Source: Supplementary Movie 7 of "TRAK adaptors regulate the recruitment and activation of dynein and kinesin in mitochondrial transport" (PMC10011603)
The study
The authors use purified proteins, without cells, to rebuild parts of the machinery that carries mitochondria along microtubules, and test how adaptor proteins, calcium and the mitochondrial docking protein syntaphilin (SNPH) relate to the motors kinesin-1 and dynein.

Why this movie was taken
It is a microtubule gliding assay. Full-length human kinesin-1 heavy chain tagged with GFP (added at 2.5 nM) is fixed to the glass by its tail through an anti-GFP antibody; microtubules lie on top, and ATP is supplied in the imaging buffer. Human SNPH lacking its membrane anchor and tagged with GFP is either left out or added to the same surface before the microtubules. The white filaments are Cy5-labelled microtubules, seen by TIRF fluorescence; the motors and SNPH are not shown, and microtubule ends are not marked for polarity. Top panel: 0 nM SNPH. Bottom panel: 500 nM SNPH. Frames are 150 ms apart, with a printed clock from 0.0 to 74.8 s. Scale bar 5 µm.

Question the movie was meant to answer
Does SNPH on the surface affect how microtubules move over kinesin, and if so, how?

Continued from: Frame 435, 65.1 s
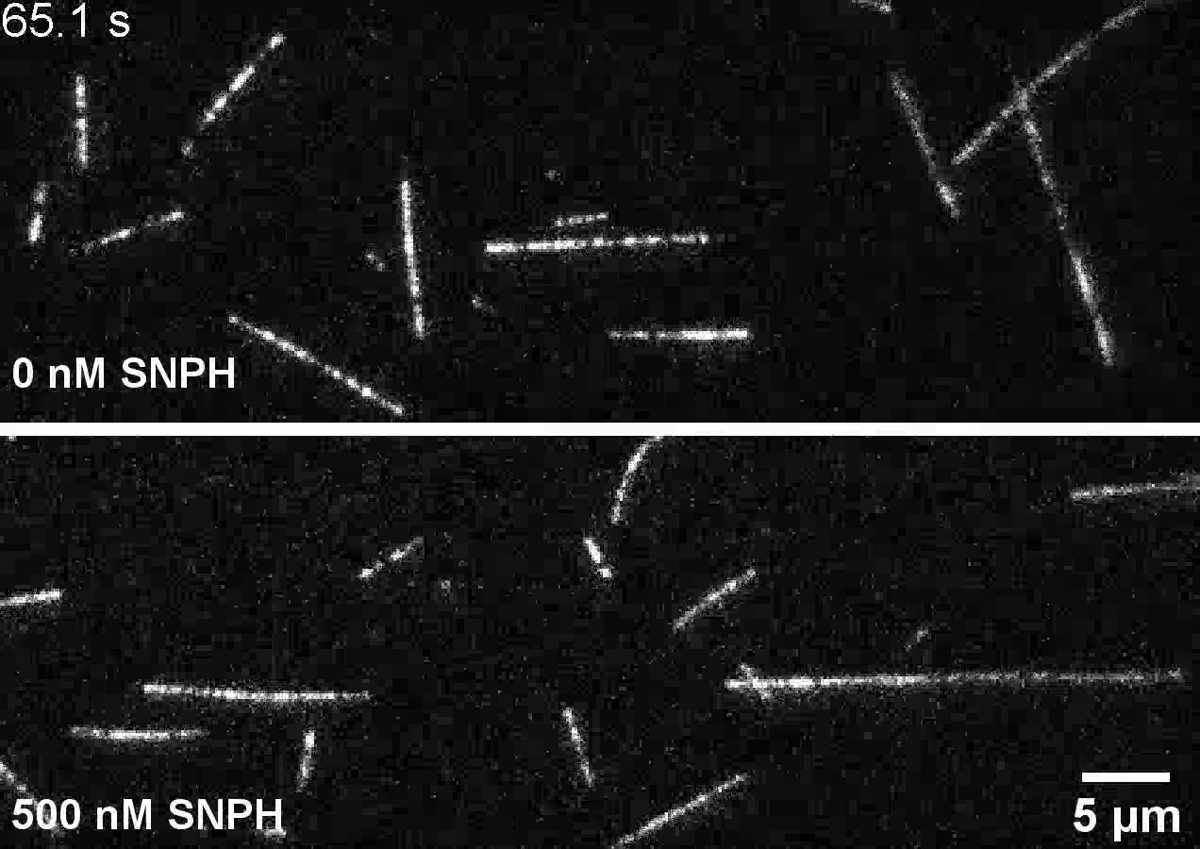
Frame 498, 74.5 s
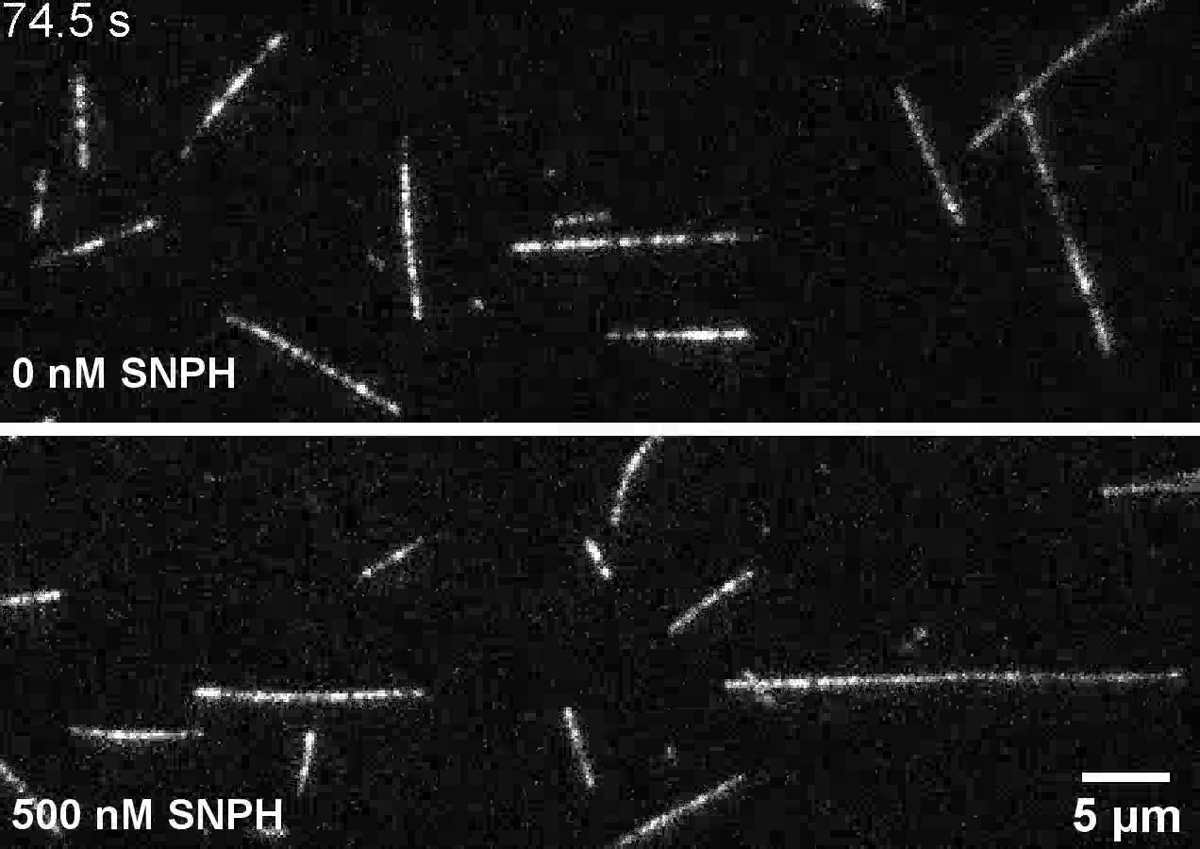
Kinesin still drives fast gliding on the SNPH surface, but only for a minority of microtubules. One long filament there speeds up gradually, from about 0.2 to at least 0.35 µm/s, covering nearly 3 µm in total while a neighbour about 2.5 µm to its side stays put. The filament leaving the field runs at about 0.3 µm/s and nearly stops again near 71 s. The short filament that slid across the longest one advances only about 0.4 µm and halts near 68 s; SNPH or the crossed filament itself may be resisting it.

Without SNPH, motion stays slower but more widespread: several filaments cover 0.4–1.6 µm (about 0.05–0.17 µm/s), and at least three barely shift.

Across the movie, SNPH reduces the fraction of microtubules moving and makes the movers more stop-and-go, without capping the speed of free ones. Reversible tethers outweighing kinesin's pull explain this best, but with motors and SNPH unseen and few filaments tracked, local motor inhibition cannot be excluded.

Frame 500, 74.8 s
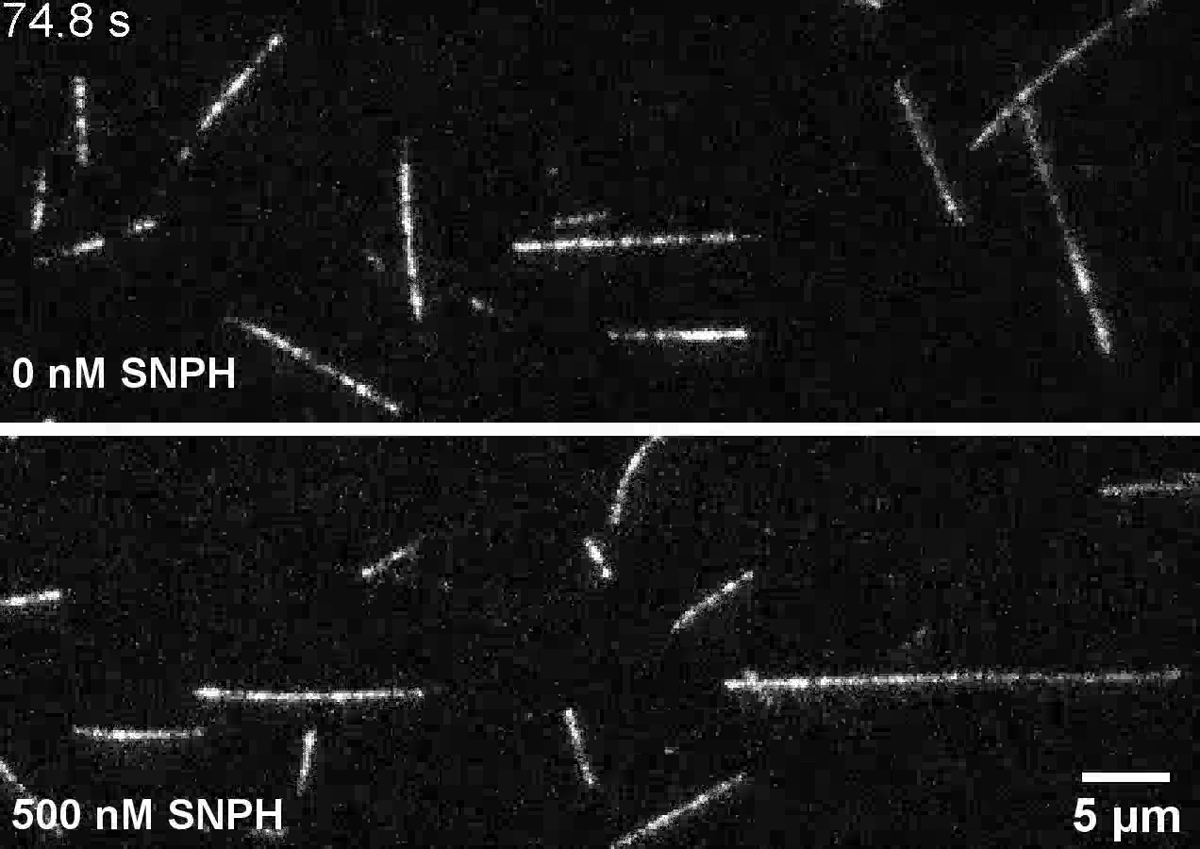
Neither surface changes detectably in these last 0.3 s, and no change is expected: even at the fastest recent gliding, about 0.35 µm/s, kinesin would move a microtubule only about 0.1 µm, close to the flicker between frames. This interval therefore cannot separate gliding filaments from pinned ones. The same microtubules remain bound on both surfaces. One SNPH-free filament seems to split at a stretch that was already dim, but its two ends stay in place, so this is probably signal fluctuation over sparse label, not severing.

The movie's answer still rests on the longer intervals: with SNPH, fewer microtubules move and they stop and restart, yet freed ones glide about as fast as the quickest controls. Reversible tethering fits best and would suit a protein that docks mitochondria in axons, where SNPH is membrane-anchored. In other work SNPH binds microtubules directly and also inhibits kinesin-1 once bound to it (PMC8077471), so both actions may contribute here. A GFP-tagged protein that binds neither microtubules nor kinesin, added at the same concentration, would help test whether competition for antibody sites contributes.

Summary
Kinesin-1 held to the glass by its tail pushes microtubules along their own axes, probably minus end first. Without SNPH, about 11 of 14 filaments move more than 2 µm in 74.8 s. The fastest cover about 10–12 µm, while a few stay nearly still and others pause, one from about 48 s.

With SNPH, filaments stay bound, but only four of about 15 clearly move more than 2 µm. One long filament covers about 14 µm and partly leaves the field, another about 9 µm, including nearly 3 µm after 65 s. A short one moves about 6 µm in bouts, crosses the longest microtubule by 65 s and then stops; another glides out of the field by about 16 s. One more creeps 1.7 µm. The rest, including the longest, shift less than 1 µm.

Movers that stay in view on the SNPH surface stop and restart: arrests near 6, 23, 30, 55 and 71 s, restarts near 30, 53 and 60 s. Motors there still work, so SNPH probably acts as a reversible tether opposing their pull, although reversible motor inhibition could look similar.

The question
Yes: with SNPH on the surface, fewer microtubules glide and movement becomes more intermittent, without a clearly lower top speed. The movie answers "whether" fairly clearly and "how" only partly. Comparing 0.0 with 74.8 s shows the difference in moving fraction; 18.9, 46.2 and 65.1 s show active gliders near pinned neighbours. Whole-movie averages for the fastest filaments are similar, about 0.13–0.19 µm/s on both surfaces.

Tethering fits best, but SNPH and motors are unseen, there is one field per condition, and controls also pause. In other work SNPH both binds microtubules and inhibits kinesin-1 (PMC8077471). In this study's companion movie of free kinesins, SNPH coats the microtubules, and its title reports fewer landings and lower velocity. SNPH on the filament could therefore also obstruct motors here.

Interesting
1. Freed SNPH-surface filaments reach about 0.3–0.37 µm/s, above most controls, though two controls reach 0.3–0.4 µm/s. SNPH may displace motors from antibody sites, leaving fewer inactive heads dragging. Low confidence. Test: count motors using a differently tagged SNPH, and vary kinesin density without SNPH.

2. Crossings may obstruct gliding. Without SNPH, one filament falls from nearly 0.2 to about 0.03 µm/s when its front meets a crossing microtubule near 24 s, and its front shows clearly beyond the crossing only as the other's rear leaves near 58–60 s. Another's rear advances about 2 µm after 46 s while its visible front stays at a crossing; the front may be lifted out of the TIRF field or hidden. The short SNPH-surface filament stops on the longest one. Moderate confidence for the first, low for the others. Test: label two microtubule populations differently and score many crossings.

3. Leading tips may lift off or be dim. The faint spot ahead of one SNPH-free filament, seen from 43 s to the end, is probably its tip: spot to rear is about 10 µm at 46.2 s, matching the filament's full length at 74.8 s. On the SNPH surface, a long glider's tip brightens suddenly near 50 s, restoring its original length. Moderate confidence. Test: polarity-marked, evenly labelled microtubules with simultaneous epifluorescence.

